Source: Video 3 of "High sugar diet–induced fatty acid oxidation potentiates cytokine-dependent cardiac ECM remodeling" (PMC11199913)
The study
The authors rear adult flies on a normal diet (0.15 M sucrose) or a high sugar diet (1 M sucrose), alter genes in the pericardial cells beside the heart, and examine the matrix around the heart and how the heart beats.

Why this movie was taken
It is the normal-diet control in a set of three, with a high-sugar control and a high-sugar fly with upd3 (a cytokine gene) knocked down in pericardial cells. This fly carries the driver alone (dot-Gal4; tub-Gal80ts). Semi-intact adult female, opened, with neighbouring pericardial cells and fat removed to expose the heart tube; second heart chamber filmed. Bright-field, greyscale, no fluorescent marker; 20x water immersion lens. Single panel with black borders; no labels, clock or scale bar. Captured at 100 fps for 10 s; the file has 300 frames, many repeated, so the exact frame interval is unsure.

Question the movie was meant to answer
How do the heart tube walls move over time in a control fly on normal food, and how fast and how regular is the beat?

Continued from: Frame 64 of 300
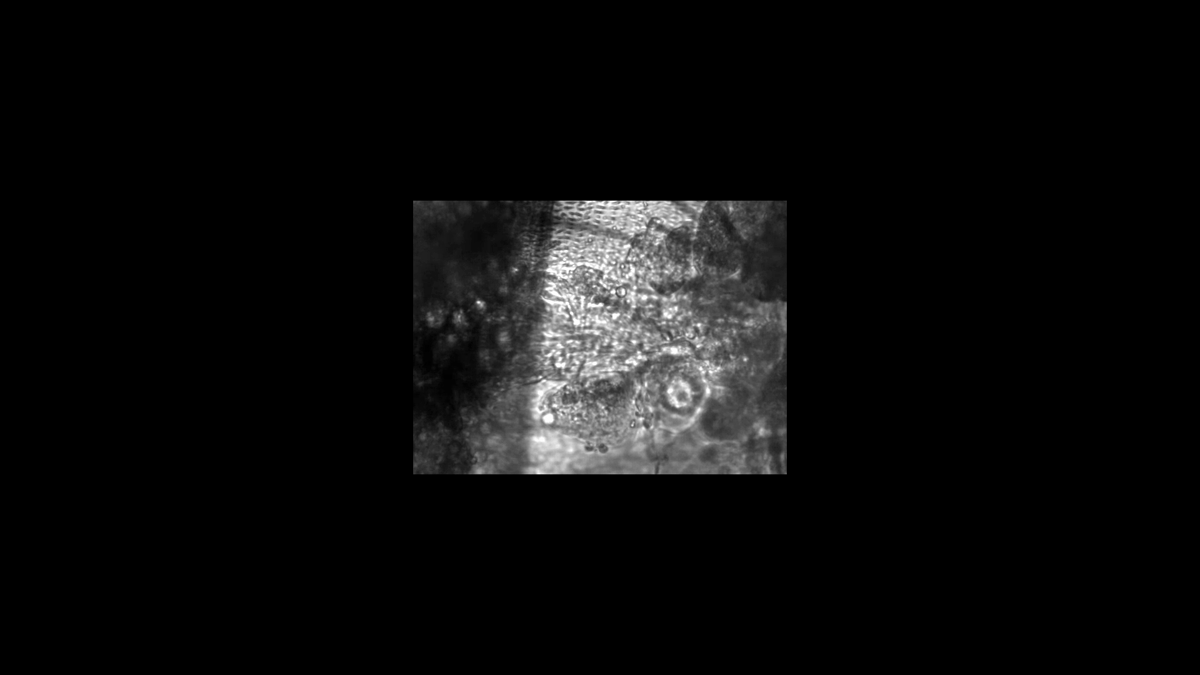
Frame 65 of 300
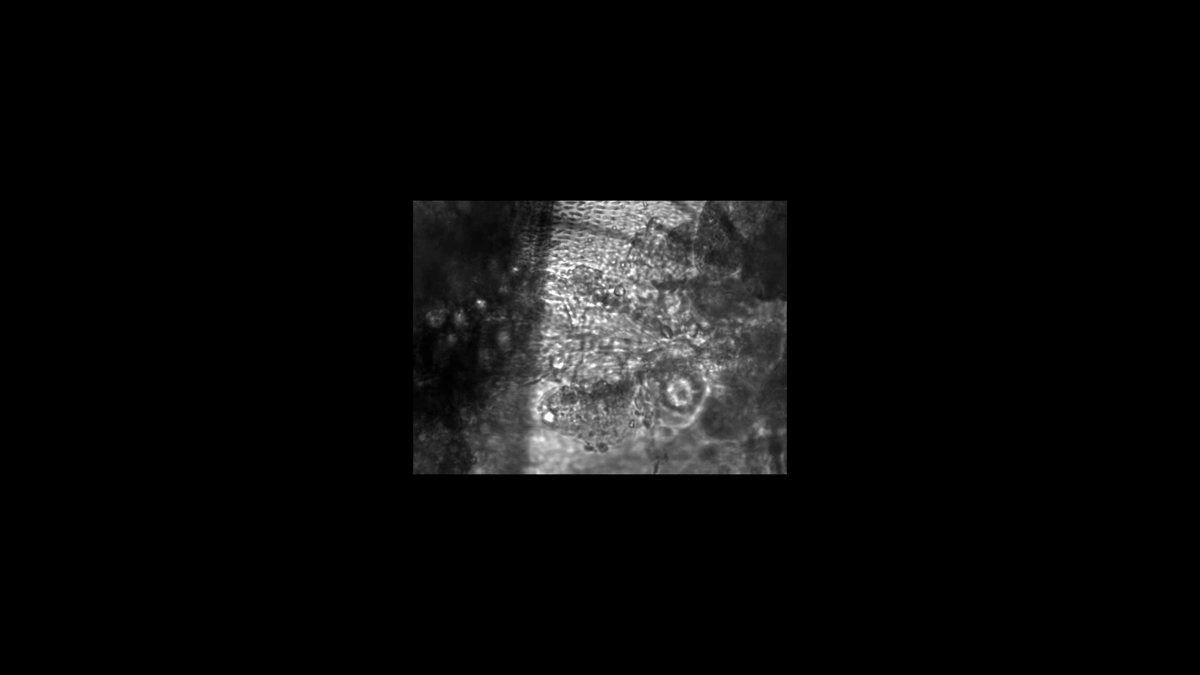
The heart leaves its contracted hold and starts to relax, in the largest single step of the return. Tissue opposite the ringed body draws back and uncovers the pale oval body, while the margin beside the ringed body moves the other way, so the two sides part. The fibres again sweep toward their convergence, but the neck is only beginning to be rebuilt. The ringed body swings back toward the heart too. The granular cell's inclusion is still bright and only slightly shifted, as expected from its earlier lag.

Cross-bridges are probably detaching as cytosolic calcium falls, letting stretched matrix and alary muscles pull the wall outward. Such an abrupt start suggests that the cardiomyocytes along this stretch let go nearly together.

Contraction lasted between four and five frames, or about 0.15 s if 300 frames span 10 s. Returns near frames 1, 17, 33, 49 and 65 are 15–16 frames apart, strengthening the case for a steady rhythm near 1.9 beats per second. Lumen width remains unmeasured.

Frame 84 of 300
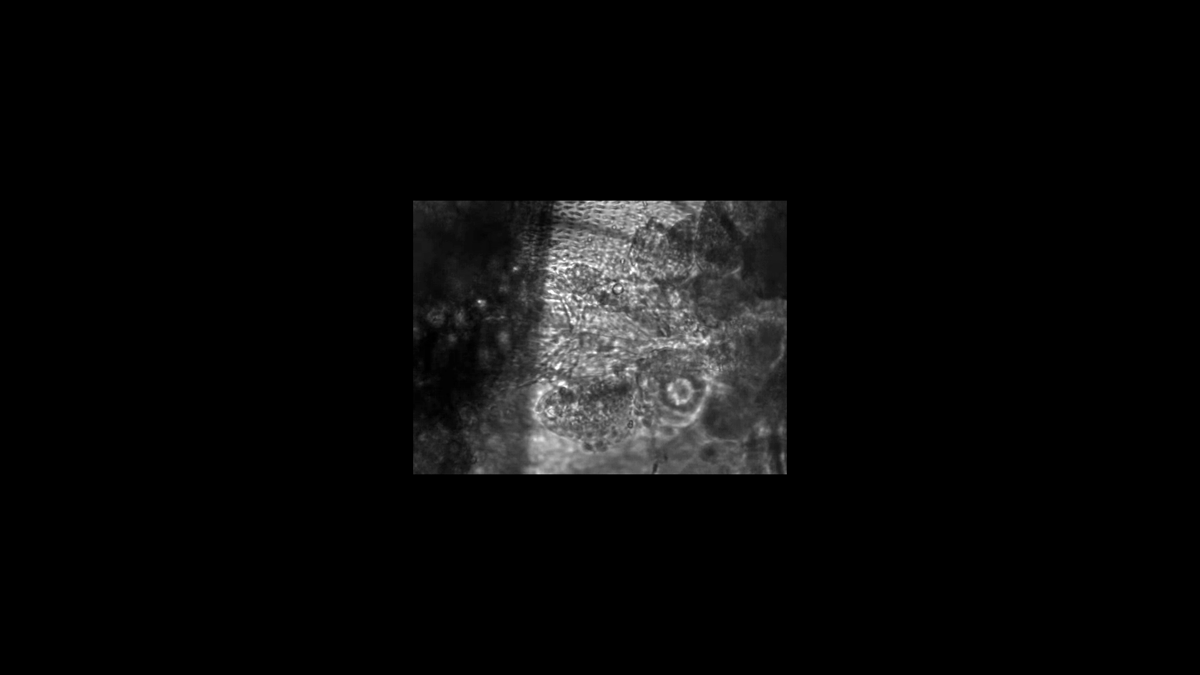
The heart completes another cycle: it finishes relaxing, rests, contracts and relaxes again. By frame 68 the fibres have rebuilt the neck, which they keep through frame 75. By frame 77 the neck is giving way and the flanking tissue is moving in. By frame 81 that tissue is drawing back, and the neck is restored by 84. Frames 65 and 81 look closely alike, down to the still-bright inclusion in the granular cell, so the wall retraces the same path and the cell again lags. Elastic matrix and alary muscles probably reset the same resting shape after each calcium-driven contraction.

The inclusion brightens no more than the whole picture between 70 and 75, so the brightening of the last rest does not recur. Viscoelastic creep or slow filling is therefore less secure as its explanation.

Returns near 1, 17, 33, 49, 65 and 81 are 15–16 frames apart, or about 1.9 beats per second if 300 frames span 10 s. Five similar intervals support a regular rhythm, to within about a frame.

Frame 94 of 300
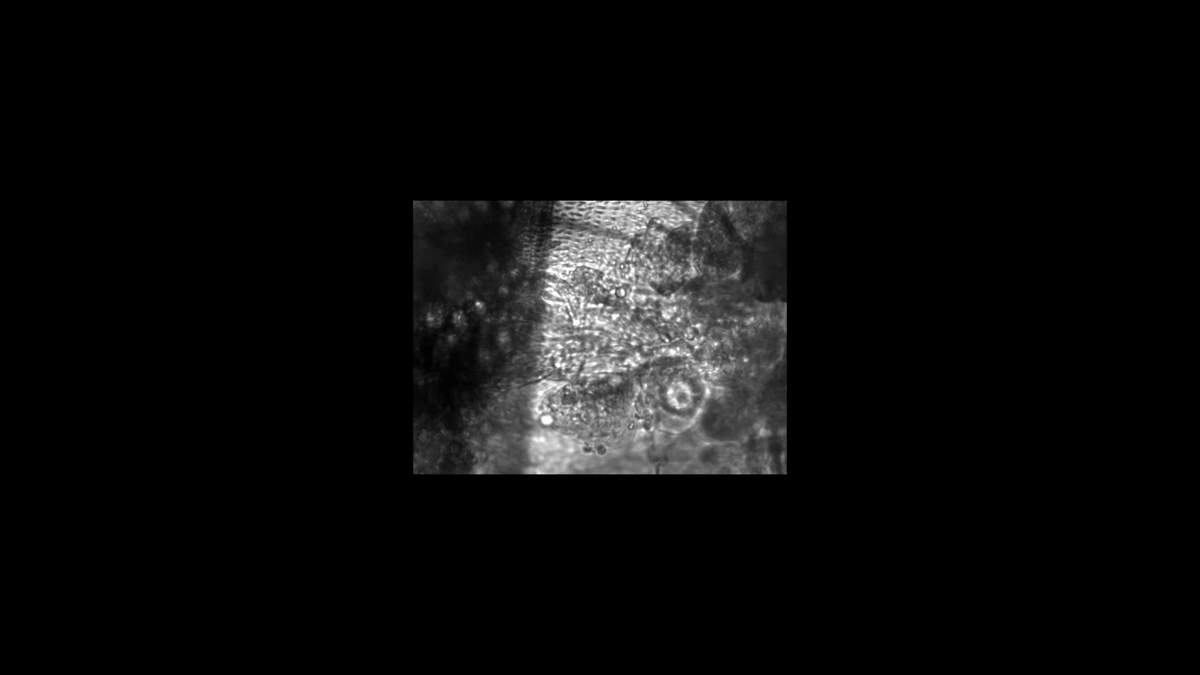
The heart rests for about eight frames, then contracts abruptly. The fibres hold their relaxed neck through frame 91, begin to move at 92, and by 94 the neck is gone and the flanking tissue opposite the ringed body has moved in. This is probably diastole, with the cardiomyocytes' pacemaker currents bringing them to threshold, followed by coordinated calcium release and shortening.

The margin beside the ringed body shifts toward the incoming flanking tissue, so the stroke narrows the region from both sides. The ringed body and the granular cell's inclusion move the other way, away from the heart, while the cuticle hardly moves. The contracting heart therefore seems to swing its neighbours sideways as well as squeeze, and only opposed motion of the two sides, not the drift of any one cell, speaks for narrowing.

The inclusion's rise late in the rest is mostly shared by the whole picture; its real change comes with the stroke.

Strokes begin near 13, 28, 45, 61, 77 and 93, keeping the rhythm regular to within about a frame.

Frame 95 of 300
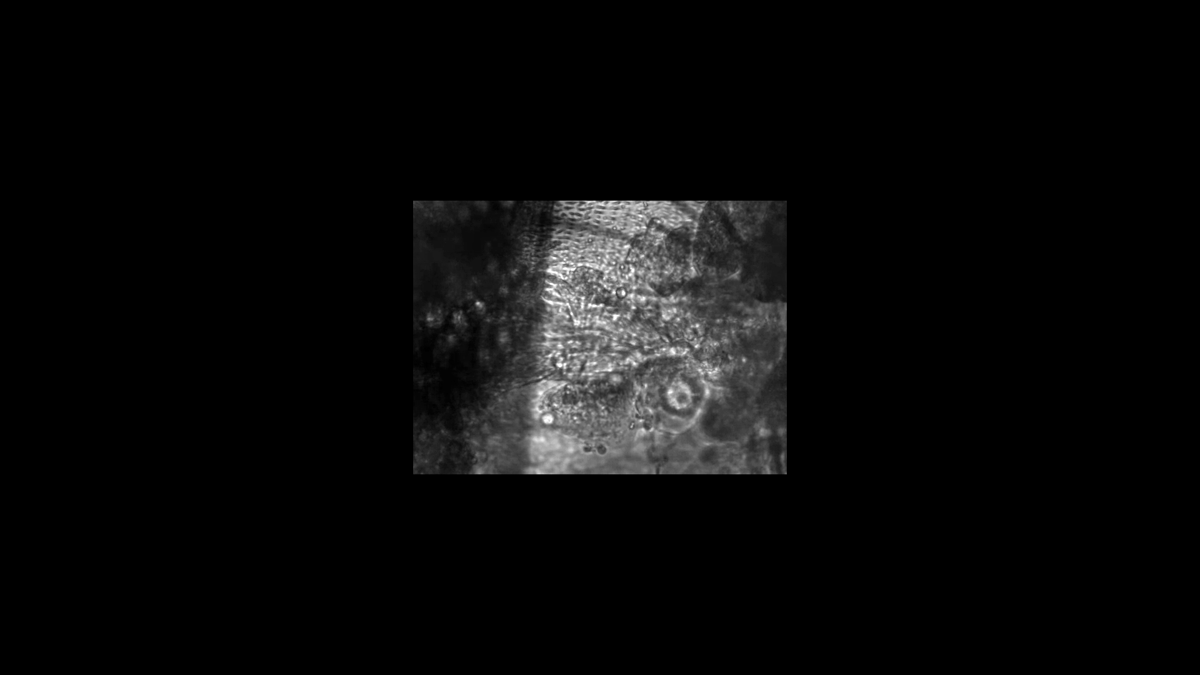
The heart is still completing its contraction: the stroke that began near frame 93 carries on, but with much smaller displacement than its abrupt onset. The fibres slide toward their convergence, furthest at the opposite end and hardly at all at the convergence itself, so this stretch is again gathered up lengthwise, as at the same stage in frame 15. The thin bright margin at the cleft sinks a little toward the ringed body as the margin beside that body shifts slightly to meet it. Cross-bridges are probably still shortening the cardiomyocytes or ventral longitudinal muscle as load and tissue stiffness slow them.

The droplet and the granular cell follow by about as much as the fibres, while the ringed body is nearly still, so its push away from the heart is over. The inclusion loses some brightness only as the whole picture darkens. The flanking tissue has not drawn back, so relaxation is not yet evident. This one step adds nothing on rate or regularity.

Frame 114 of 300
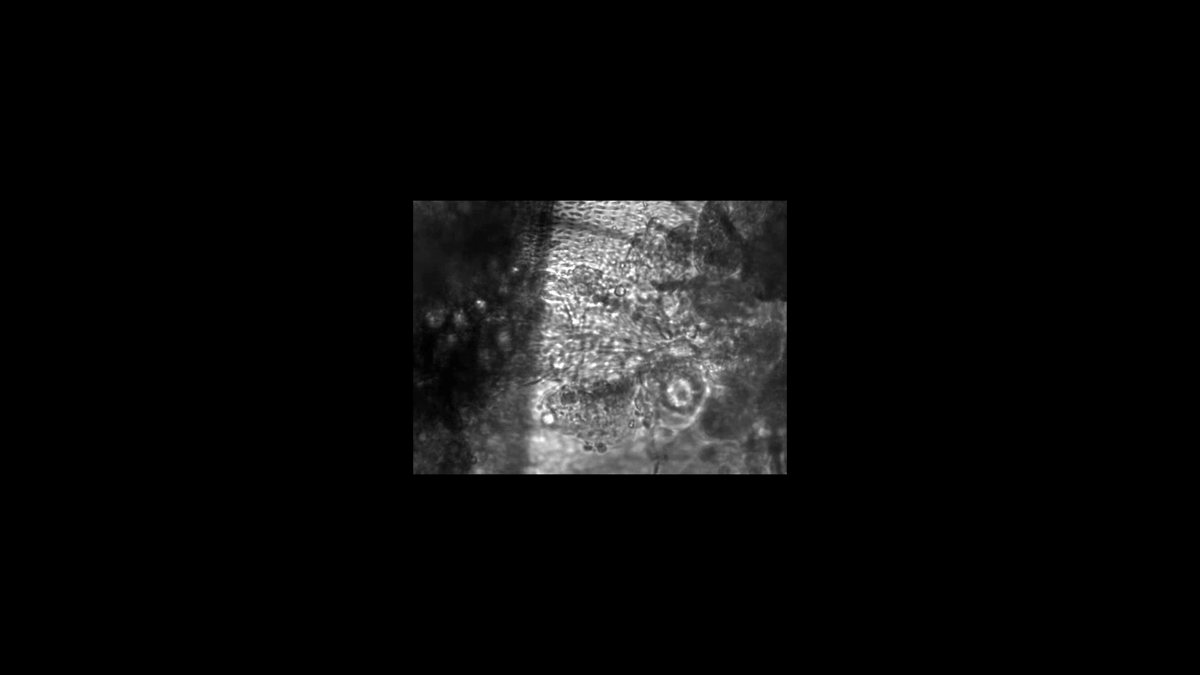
The heart relaxes, rests, contracts and begins to relax again, so one more beat follows the established sequence. By frame 98 the flanking tissue has drawn back from the pale oval body and the neck is partly re-formed, while the granular cell's inclusion is still bright; by 101 it has dimmed, so the lag recurs. The two sides keep parting by ever smaller steps to about 105, and then the neck holds through 108. Relaxation therefore has a fast part, probably recoil as calcium falls and cross-bridges detach, and a slower part, perhaps viscoelastic settling of matrix or passive refilling.

By 111 the neck is lost and the flanking tissue has moved in. At 114 that tissue is already withdrawing, though the fibres have only begun to converge, so this return is at an earlier stage than at 98. Returns now fall near 97 and 114, about 17 frames apart. Seven intervals of 15–17 frames give about 1.9 beats per second if 300 frames span 10 s and suggest steady pacemaking.

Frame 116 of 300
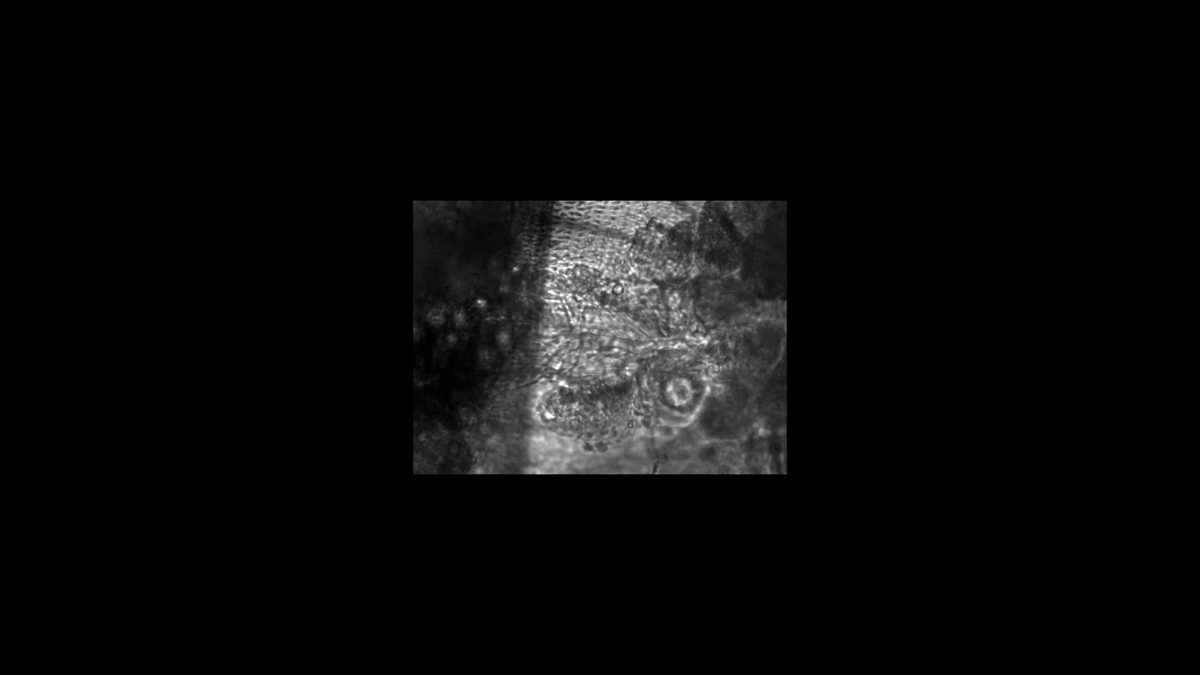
The heart carries through the relaxation it had just begun, and the neck is largely rebuilt within two steps. In the first step the fibres sweep to their convergence and the pale cleft there closes into a bright band; in the second, smaller step the band sharpens. Across both, the flanking tissue draws away from the heart while the margin beside the ringed body moves the opposite way, so the two sides of the region part, as a reopening chamber should. This fits rapid recoil as cross-bridges detach, followed by slower settling of matrix and muscle.

The droplet, the granular cell's inclusion and the ringed body all shift in one direction, reversing the sideways swing of the stroke. Each beat therefore rocks the surrounding soft tissue as well as deforming the heart, so the motion of any one neighbour cannot stand in for lumen diameter. The inclusion stays bright through the first step and shrinks in the second, while a bright spot strengthens at the granular cell's heart-facing edge; the cell is probably still tilting or changing depth as it is drawn along through compliant matrix.

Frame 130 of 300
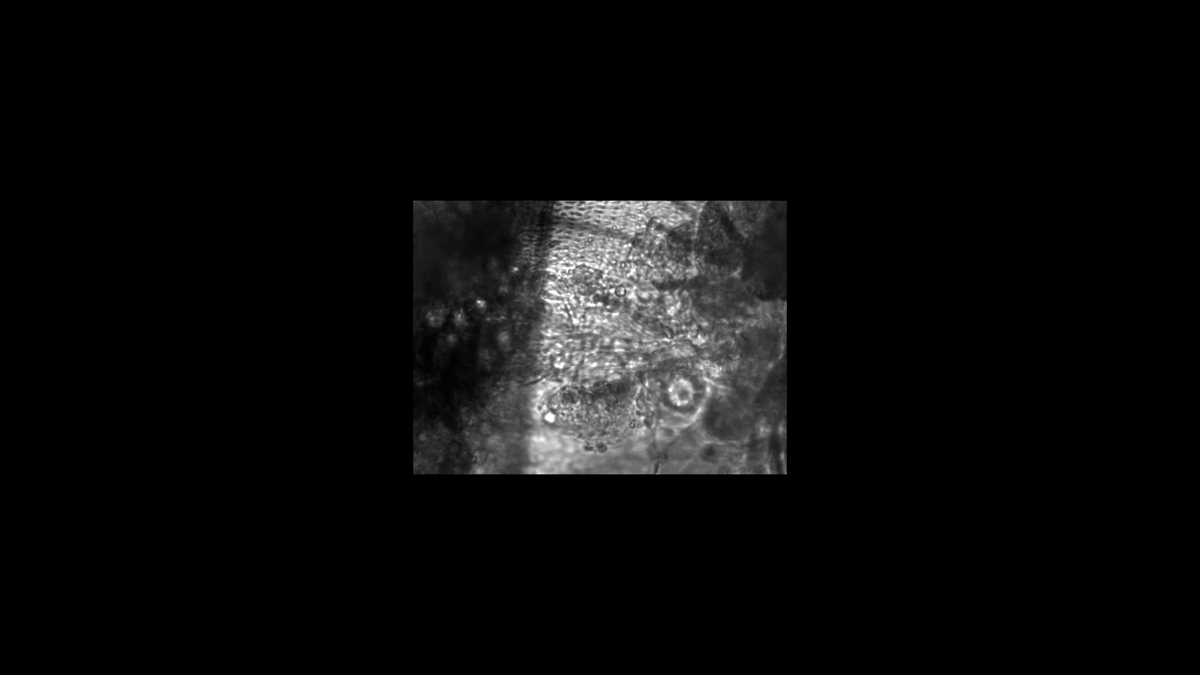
The heart rests, makes one more stroke and is now starting to relax. The fibres keep their neck almost unchanged from frame 118 to 125, so after the slow settling seen earlier the wall seems to reach a mechanical plateau, with matrix tension and load balanced while pacemaker currents probably bring the cardiomyocytes back to threshold. By frame 128 the neck is lost and the flanking tissue opposite the ringed body has swung in, as expected of coordinated calcium release and shortening.

At frame 130 that tissue is withdrawing and the fibres are beginning to converge, while the droplet has come only part of the way back. The granular cell's inclusion, dim at mid-rest, is still bright, so its lag recurs.

This early-relaxation stage resembles frame 114, 16 frames earlier, so the wall again retraces its path on schedule. The rhythm stays near 1.9 beats per second if playback is real time, though this sampling cannot resolve small jitter.

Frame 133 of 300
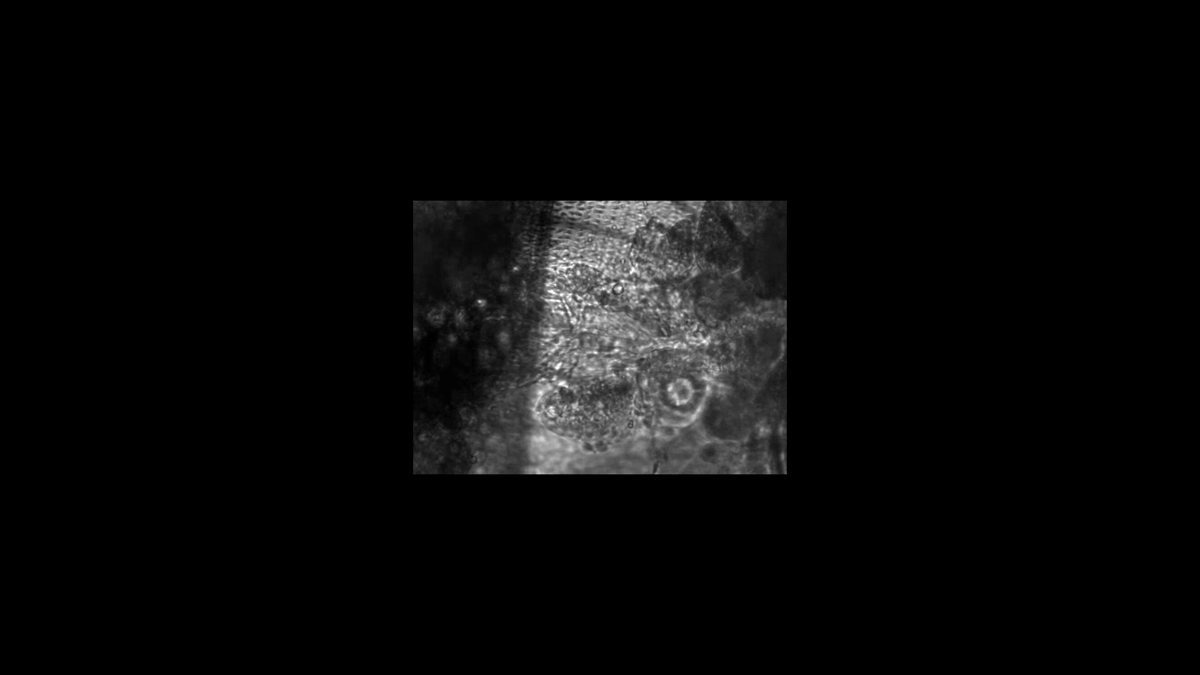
The heart completes the relaxation it had just begun, in steps of decreasing size. The fibres first tighten toward their convergence, and then the neck sharpens as darker granular tissue is exposed between it and the ringed body. The flanking tissue is still drawing away and the margin beside the ringed body still moving the opposite way at frame 133, so the two sides are parting slowly and the wall is near rest but not yet there. Falling calcium and cross-bridge detachment, with recoil of matrix and alary muscles, probably drive the fast part, and viscoelastic settling or refilling the slow part.

The granular cell's inclusion shrinks and then fades to a dim ring, while a bright spot appears at the cell's heart-facing edge, as in frame 116. That repeat favours a reproducible tilt or depth change through compliant attachments.

The bright band at the neck becomes narrower while the flanks part, so the band is not the lumen's outline; it is probably ventral longitudinal muscle or wall seen obliquely. The parting of the two sides supports this phase as relaxation.

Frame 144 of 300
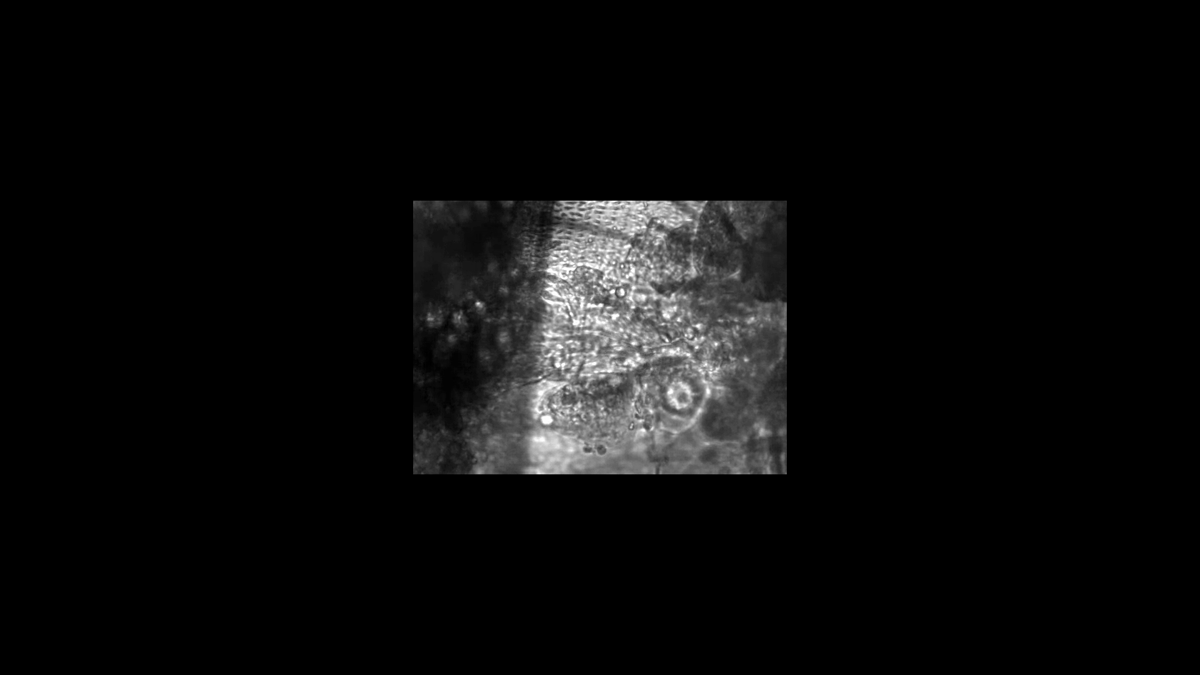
The heart completes its rest and contracts again. The fibres hold their narrow neck from frame 133 through 141, begin to move at 142, and by 144 the neck has given way, the flanking tissue has swung in over the pale oval body, and the droplet has followed. The margin beside the ringed body shifts to meet it while the ringed body itself is pushed away, so squeeze and sideways swing again come together. A rest of about ten frames ending in a change within two fits slow pacemaker depolarisation followed by nearly synchronous calcium release and shortening.

The granular cell's inclusion brightens gradually late in the rest, but most of that rise is shared by the whole picture, so it says little about slow filling or creep. With the stroke the inclusion enlarges and shifts away from the heart as the bright spot on the cell's heart-facing edge fades, which does mark a tilt or depth change.

This stroke begins about 17 frames after the last, so the rhythm still looks regular to within about a frame.

